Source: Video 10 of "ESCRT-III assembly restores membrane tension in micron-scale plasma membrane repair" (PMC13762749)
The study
The authors wound the epidermis of living, immobilised young adult C. elegans with a needle, a UV laser or ultrasound, film the repair, and test what the ESCRT-III protein VPS-32 (the worm CHMP4B) does at wounds of different sizes.

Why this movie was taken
It is one of three photobleaching (FRAP) movies, the others being of unwounded epidermis and of a small laser wound. Here VPS-32 signal at a large wound (needle-made, according to the related figure) was bleached 1 h after wounding. The worm carries single-copy VPS-32::GFP (own promoter) and the epidermal plasma membrane marker myr::mKate2. Spinning-disk confocal. Top left: myr::mKate2 (magenta; the caption says red). Top right: VPS-32::GFP (green). Bottom left: merge. Bottom right: black, with the clock. One frame every 10 s for 20 min. The first frame has no clock and is probably before bleaching; the clock probably counts from bleaching, although the caption says from wounding. The exact bleached area is not stated. Scale bar 10 µm.

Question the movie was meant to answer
After bleaching at a large wound, does the VPS-32::GFP signal return, how fast and how fully, and how does the membrane marker behave?

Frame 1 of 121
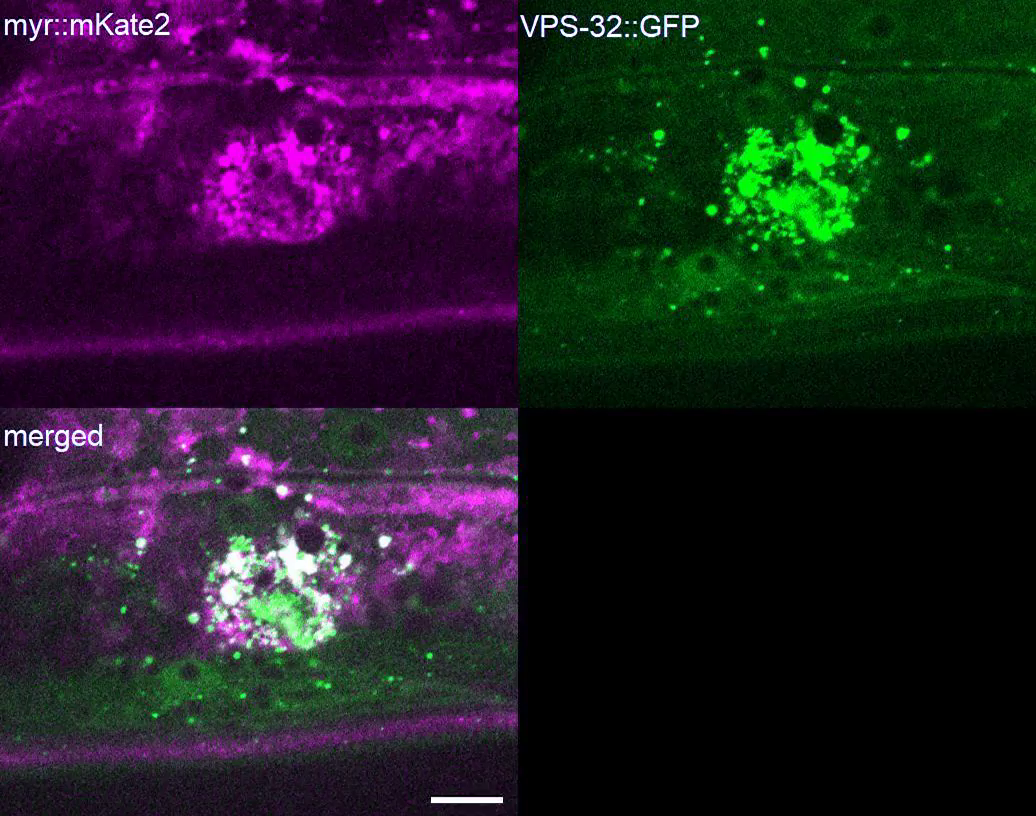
The large syncytial epidermis of this worm is repairing a needle wound made about an hour earlier. It is a thin, multinucleate cell layer under the cuticle, so a tear in its apical membrane must be sealed by the shared cytoplasm and membrane around it. In this tissue, wounding is known to recruit the ESCRT-III subunit VPS-32 and the ATPase VPS-4 (PMC7855202). On yeast endosomes, ESCRT-III assemblies exchange subunits continuously, with help from Vps4 (PMC5665648).

Here VPS-32 is packed into a patch of coarse, merging clumps roughly 20 µm across, far brighter than the faint cytosolic signal around it. Scattered puncta outside are probably endosomes or membrane fragments. Myr::mKate2 is also concentrated at the wound in a granular mesh, so membrane has piled up or folded there. Many clumps carry both markers, but a core along one side is rich in VPS-32 with relatively little membrane marker, so VPS-32 does not simply follow membrane amount. A sharply bounded round body, 3–4 µm across, touches the largest clump at the wound's outer edge and is dark in both channels, perhaps a vacuole.

This is probably the pre-bleach state. Bleaching will test whether these assemblies exchange subunits with the cytosol or keep recruiting new ones, either of which would restore signal, or are stable, which would leave them dim.

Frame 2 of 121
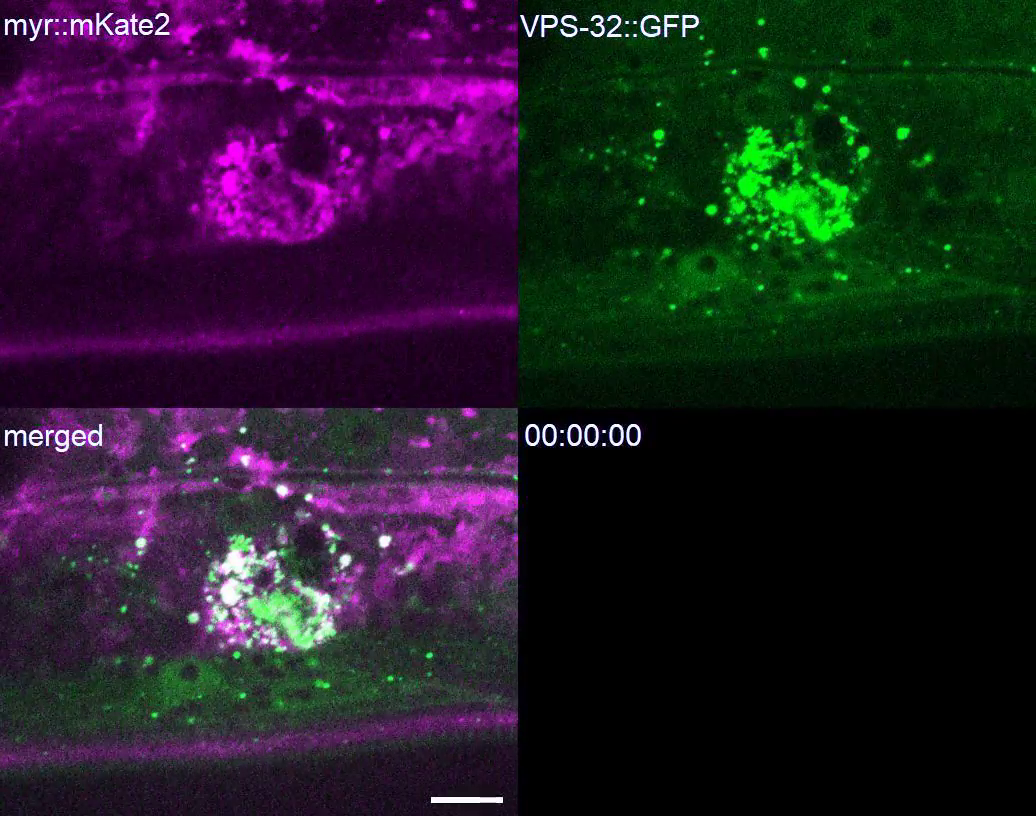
The wound itself has not lost this material. The laser has bleached a zone about 7–9 µm across at the outer side of the patch, where the largest VPS-32 clump has gone dark while clumps just outside it keep their position and brightness. That sharp boundary fits bleaching better than disassembly or movement, and it supports frame 1 being the pre-bleach state and the clock counting from the bleach. The zone abuts the round dark body, which was already dark and so is not part of the loss.

Myr::mKate2 is lost from the same area, so both proteins there are probably still present but unseen, and each can now report its own turnover. The cytosolic VPS-32 haze beside the bleached zone also dims by roughly a quarter near it and less farther away, as expected if monomers moved through the beam during the bleach. A faint haze remains within the zone, but the clumps have not refilled. Returning clump signal would therefore need VPS-32 to bind or assemble there, or bright clumps to move in from beside it. The unbleached remainder of the patch serves as an internal control for drift and ongoing recruitment.

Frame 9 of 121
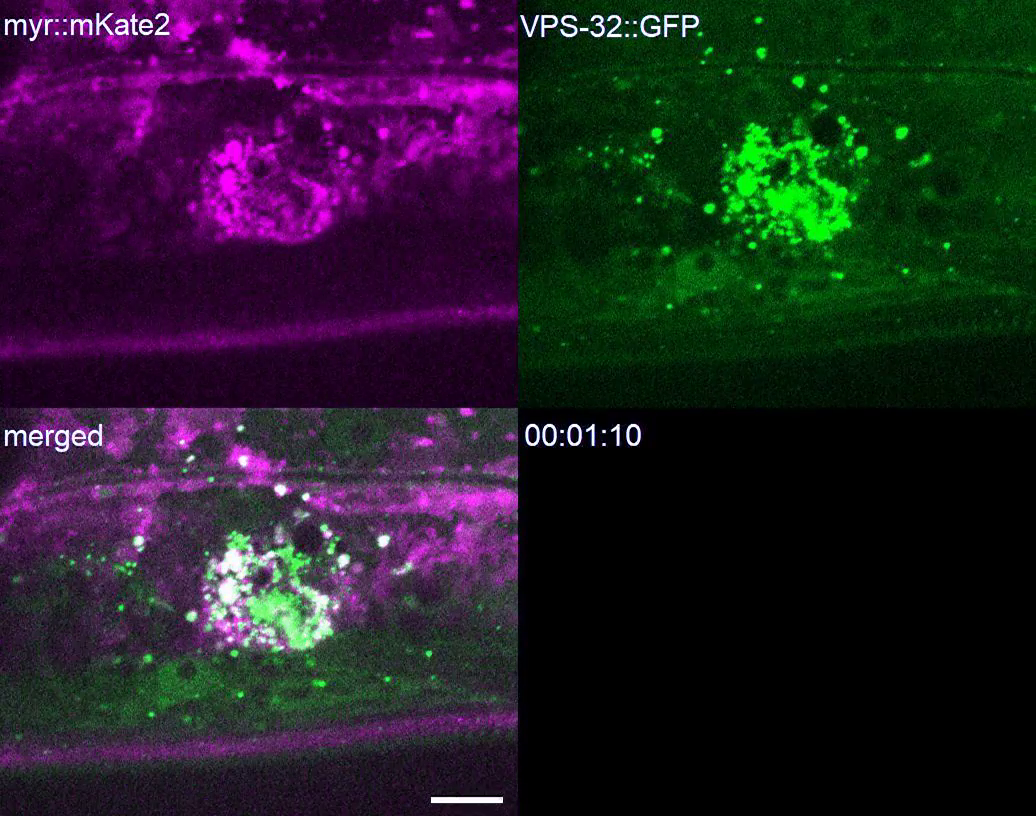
VPS-32 is being reloaded onto the wound within about a minute, so the pool in these clumps is dynamic rather than a fixed deposit. Small VPS-32 clumps reappear in the bleached area by 10 s, are clear by 30 s, and by 70 s form a bright, connected cluster. About 40–45% of the lost signal is back, an upper estimate because the original clump was saturated. The clumps emerge in place while neighbouring clumps hold their positions, which argues against bright clumps sliding in. Cytosolic VPS-32 is the likely source: the haze beside the zone, dimmed by the bleach, had largely recovered within 10 s. It could be swapping with bleached subunits (probably with VPS-4 help) or adding to growing assemblies; these frames cannot separate the two.

Myr::mKate2 regains only a faint haze, about 15% of what was lost, so the returning clumps carry mainly VPS-32 signal. Bleached membrane has probably stayed largely in place, and VPS-32 is binding it faster than fresh marked membrane arrives. The round body at the outer edge stays dark, as it was before the bleach, so it is a compartment that excludes both proteins rather than a part that has failed to exchange.

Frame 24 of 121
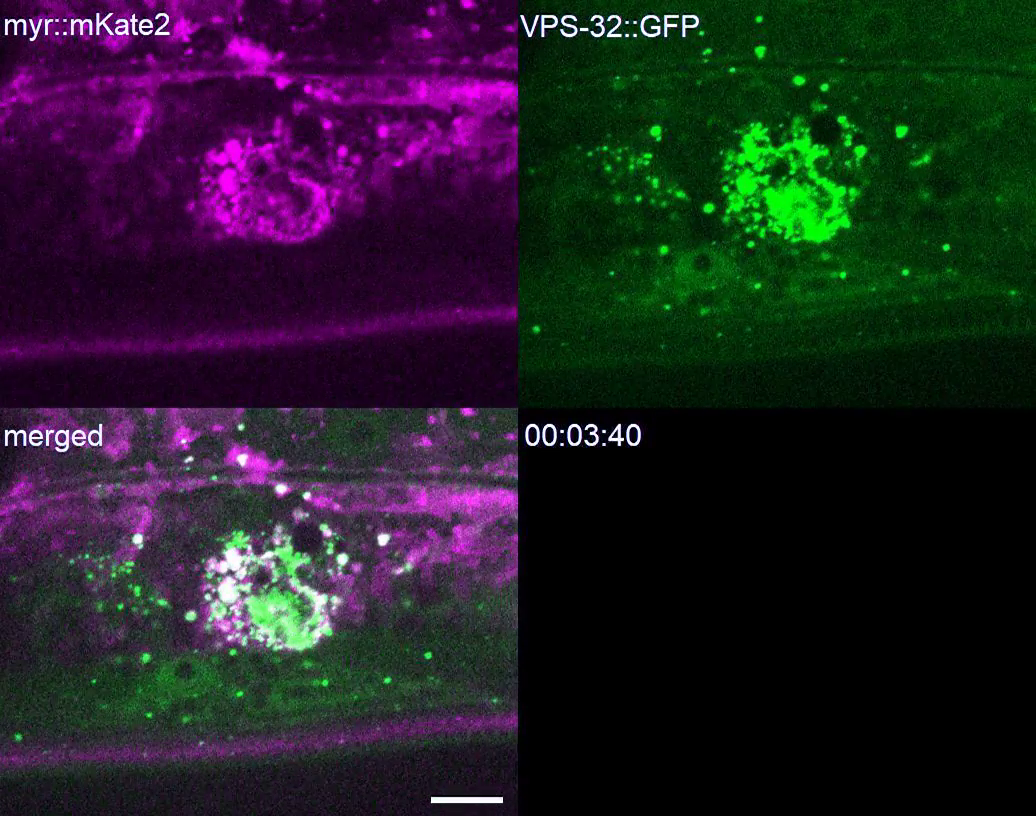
VPS-32 reloading has slowed: most of the visible return came in the first minute, and over the next two and a half minutes the returned clumps only thicken, to roughly half of the lost signal. This suggests a quickly refilled pool of binding sites, with any remaining recovery depending on slower exchange or growth. The unbleached VPS-32-rich core is also filling in, its gaps closing and its densest part widening by about a tenth, so the wound may still be gaining VPS-32 there, though a small focus change could contribute.

Myr::mKate2 returns more slowly but does return, to about a quarter of the lost signal. VPS-32 therefore loads mostly onto membrane already in place, while marked membrane begins to mix or arrive. The round body at the outer edge, present before the bleach, stays sharply bounded and darker than the surrounding cytosol in both channels, which favours an excluding compartment such as a vacuole.

Away from the wound, a cluster of VPS-32 puncta with little membrane marker grows in the epidermis to one side, from about 20 to nearly 30. Puncta elsewhere show no comparable rise, so local recruitment is possible, but a tilted layer of endosomes moving into focus would look the same.

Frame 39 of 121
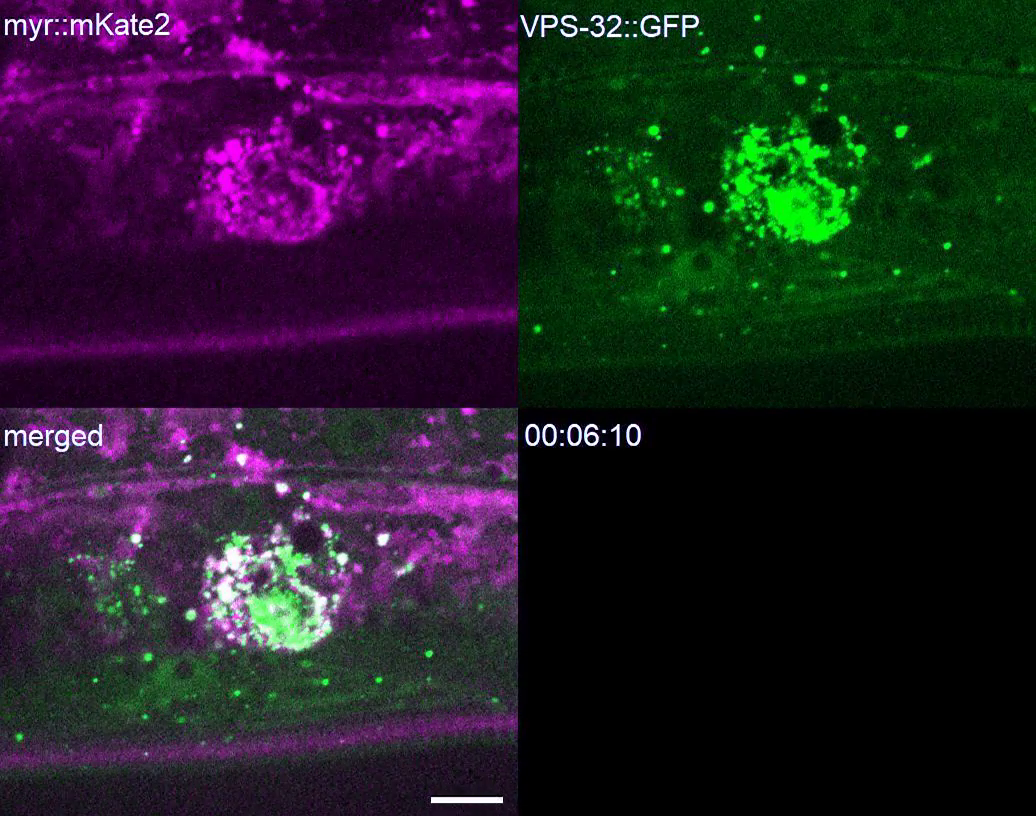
VPS-32 in the bleached area has reached a near-steady state: over these two and a half minutes the reloaded clumps keep their shape, position and brightness at about half of the lost signal. With most of the return in the first minute, this plateau suggests that the accessible binding sites filled quickly and that arrival and loss of VPS-32 now roughly balance. A stable signal does not mean the molecules are static, because bleached and fluorescent subunits could still be swapping. Mild fading from repeated imaging could also mask slow further gain.

Myr::mKate2 keeps climbing, to about a third of the lost signal, so the two markers turn over on different schedules: VPS-32 exchanges or assembles within a minute, while marked membrane mixes in or is delivered over many minutes. The unbleached VPS-32-rich core is still becoming more solid without spreading outward, whereas the clumps along the opposite flank start to thin, so the steady state does not hold across the whole wound.

The VPS-32 puncta beside the wound stay at about 30, but the cluster now reaches farther from its first row. Most puncta shift by only a few tenths of a micron, and none is seen joining the wound.

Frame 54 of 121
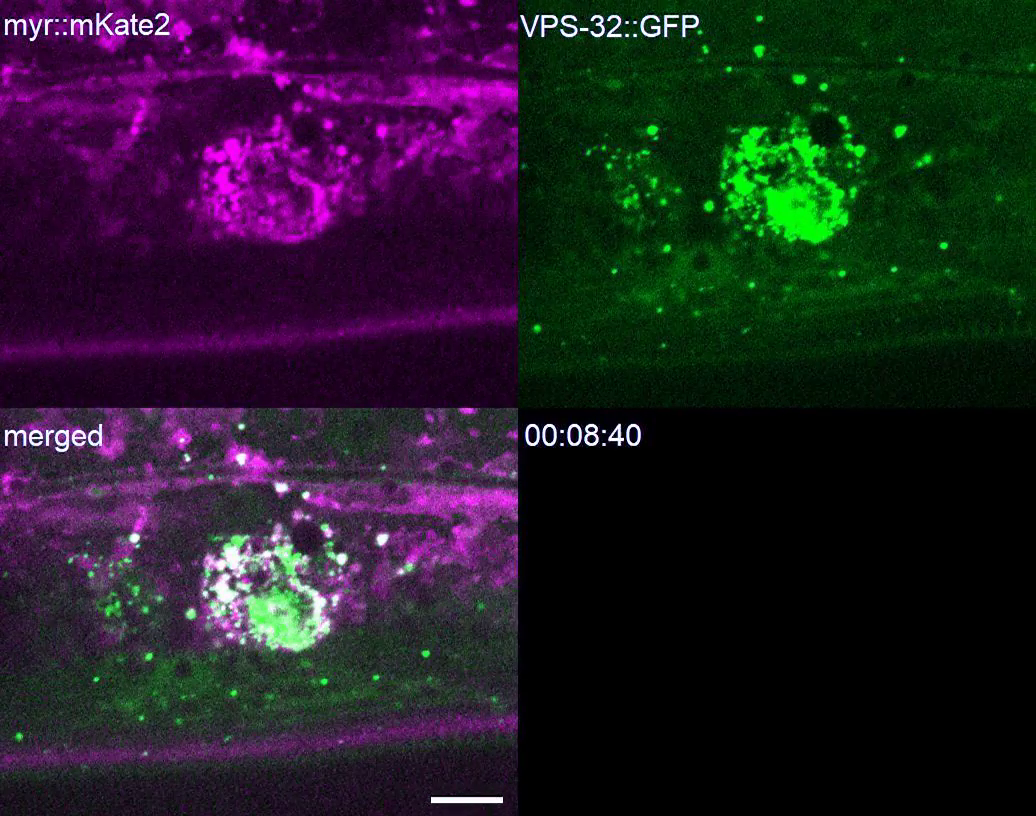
VPS-32 in the bleached area stays on its plateau. From about 6 to nearly 9 minutes, the reloaded clumps keep their outline, position and approximate brightness, so the quick first-minute refill has not been followed by a visible second wave. Persistence at fixed sites suggests that the membrane beneath continues to hold VPS-32, either through balanced exchange or because newly added filaments are now stable; a steady signal cannot tell these apart.

Myr::mKate2 continues its slow return, now a little over a third of the lost signal, and its pattern increasingly matches the VPS-32 clumps. Marked membrane is therefore reaching the sites that VPS-32 filled first; because it follows rather than leads, it is unlikely to have driven the VPS-32 recovery. In the unbleached part, a curved band carrying both markers persists along one side of the VPS-32-rich core, perhaps folded membrane bordering it. The core has stopped filling in, while clumps on the opposite flank continue to thin.

The cytosolic haze becomes slightly fainter, probably from a small focus change or imaging fade. Well outside the wound, beyond the presumed nucleus, a faint diffuse VPS-32 patch with no membrane marker begins to show. The dark round compartment remains unfilled.

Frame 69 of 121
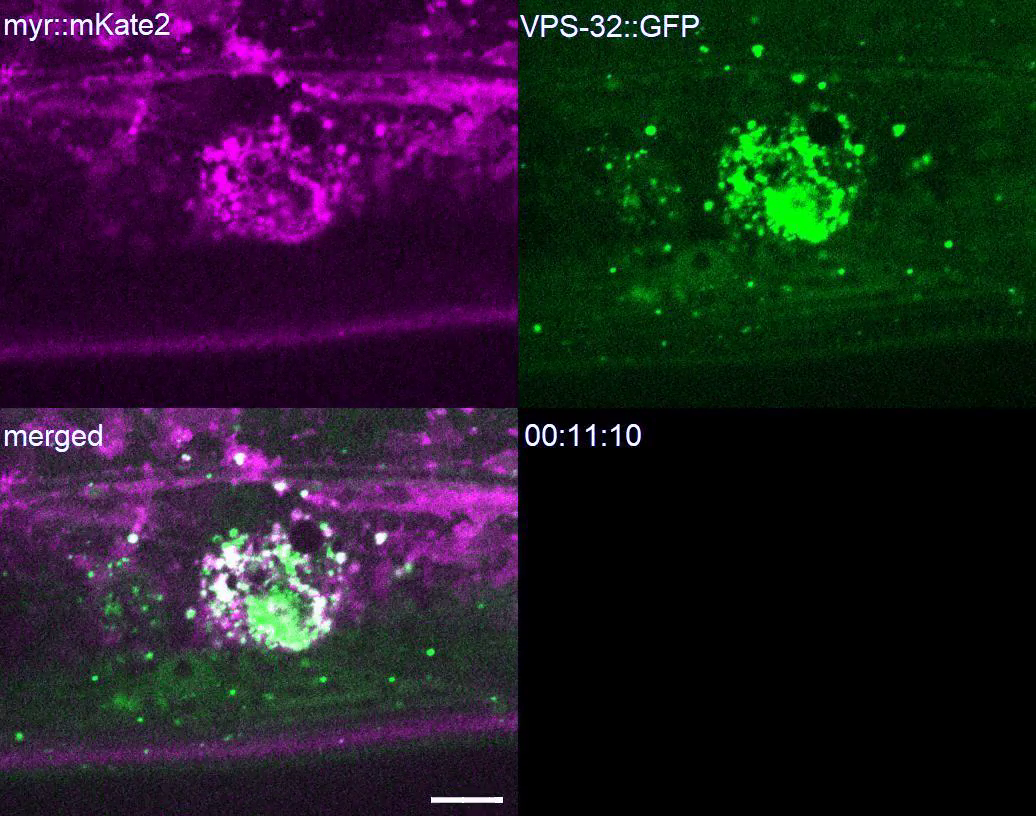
VPS-32 in the bleached area and the unbleached core remains on its plateau past 11 minutes, holding outline and approximate brightness, although subunits may still be exchanging unseen. The wound is nevertheless changing around them. Myr::mKate2 has climbed to over 40% of the lost signal and now overlaps the refilled clumps, so marked membrane is slowly mixing into or being delivered to this site, many minutes after VPS-32 refilled it. The curved membrane band beside the core persists.

Within the clumps on the wound's opposite flank, a small round gap opens as both markers dim together at one spot. A vacuole-like compartment may be swelling there, or one may be drifting into focus; a single focal plane cannot tell which.

Outside the wound, the diffuse VPS-32 patch about 14 µm from its edge becomes distinct, roughly 4 µm long and without membrane marker. It could be new recruitment to a damaged organelle or a structure entering the focal plane. The fine puncta beside the wound fall from about 30 to about 20 while larger puncta stay bright, which uniform imaging fade does not explain; they may be leaving focus or losing VPS-32. Tracked puncta move about a micron at most, and none is seen joining the wound.

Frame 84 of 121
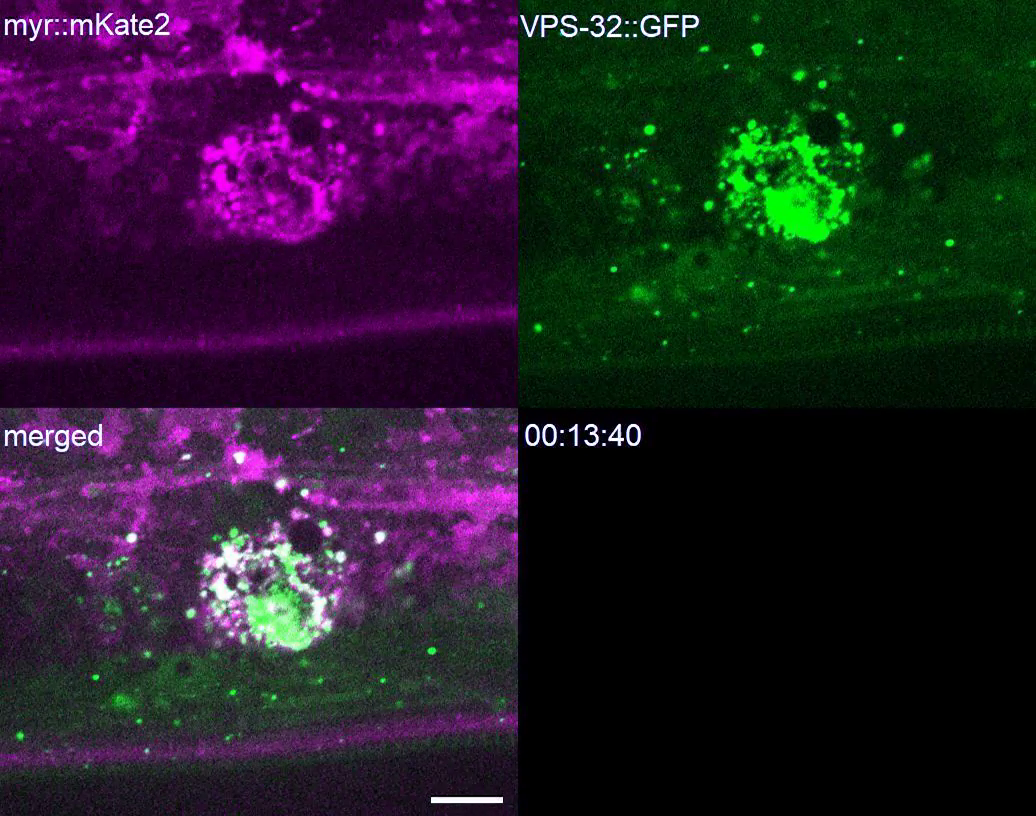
VPS-32 in the refilled clumps and the unbleached core holds steady through 13 min 40 s, so these parts of the repair site are neither visibly shedding nor accumulating much VPS-32. Myr::mKate2 in the bleached area reaches about half of the lost signal, close to the VPS-32 level, and marks the refilled clumps. Since the unbleached membrane marker changes little meanwhile, general brightening cannot explain this. Membrane here does turn over, but over minutes, whereas VPS-32 reloaded within about one. Lateral mixing and vesicle delivery both remain possible routes.

The gap on the opposite flank keeps darkening in both channels and now stands out as a rounded hole about 1.5–2 µm across beside a bright membrane-marked body, while the VPS-32 clumps around it thin a little. Its curved band beside the core has not moved.

Outside the wound, the diffuse VPS-32 patch keeps brightening while the fine puncta keep fading and the lengthwise membrane band flanking the wound thins. A slow shift in focal depth could produce all three, but real VPS-32 gain in the patch and loss from small endosomes remain possible. Most puncta barely move and none is seen joining the wound.

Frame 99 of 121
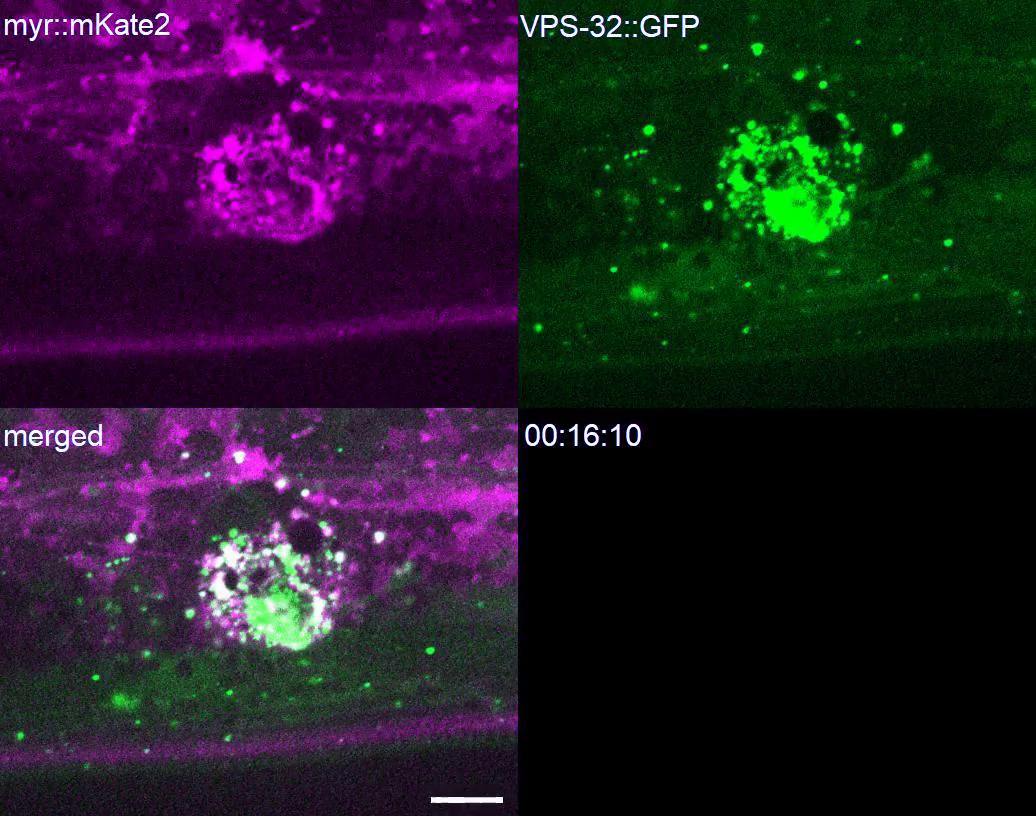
VPS-32 is still on its plateau in the refilled clumps and dense core past 16 minutes, with positions kept and only slight fading at the edges of the refilled area. Binding sites there are being kept loaded, by balanced exchange or by stable filaments. Myr::mKate2 has levelled off at about half of the lost signal, so membrane return now resembles VPS-32 return in extent although it took more than ten minutes longer.

The small round gap within the clumps on the opposite flank, which has been opening for several minutes, becomes darker, larger and sharper in both channels, about 2 µm across. It is probably a vacuole-like compartment similar to the larger one at the wound's outer edge, either enlarging or coming into focus. Steady deepening over minutes fits either.

A faint VPS-32 streak appears within about half a minute, running from a bright body beside the wound toward the wound edge. The diffuse patch beyond the presumed nucleus goes on brightening, still without membrane marker. Together with the further thinning of the flanking membrane band, these may reflect the focal plane moving slowly through the epidermis. The larger puncta barely move; none joins the wound.

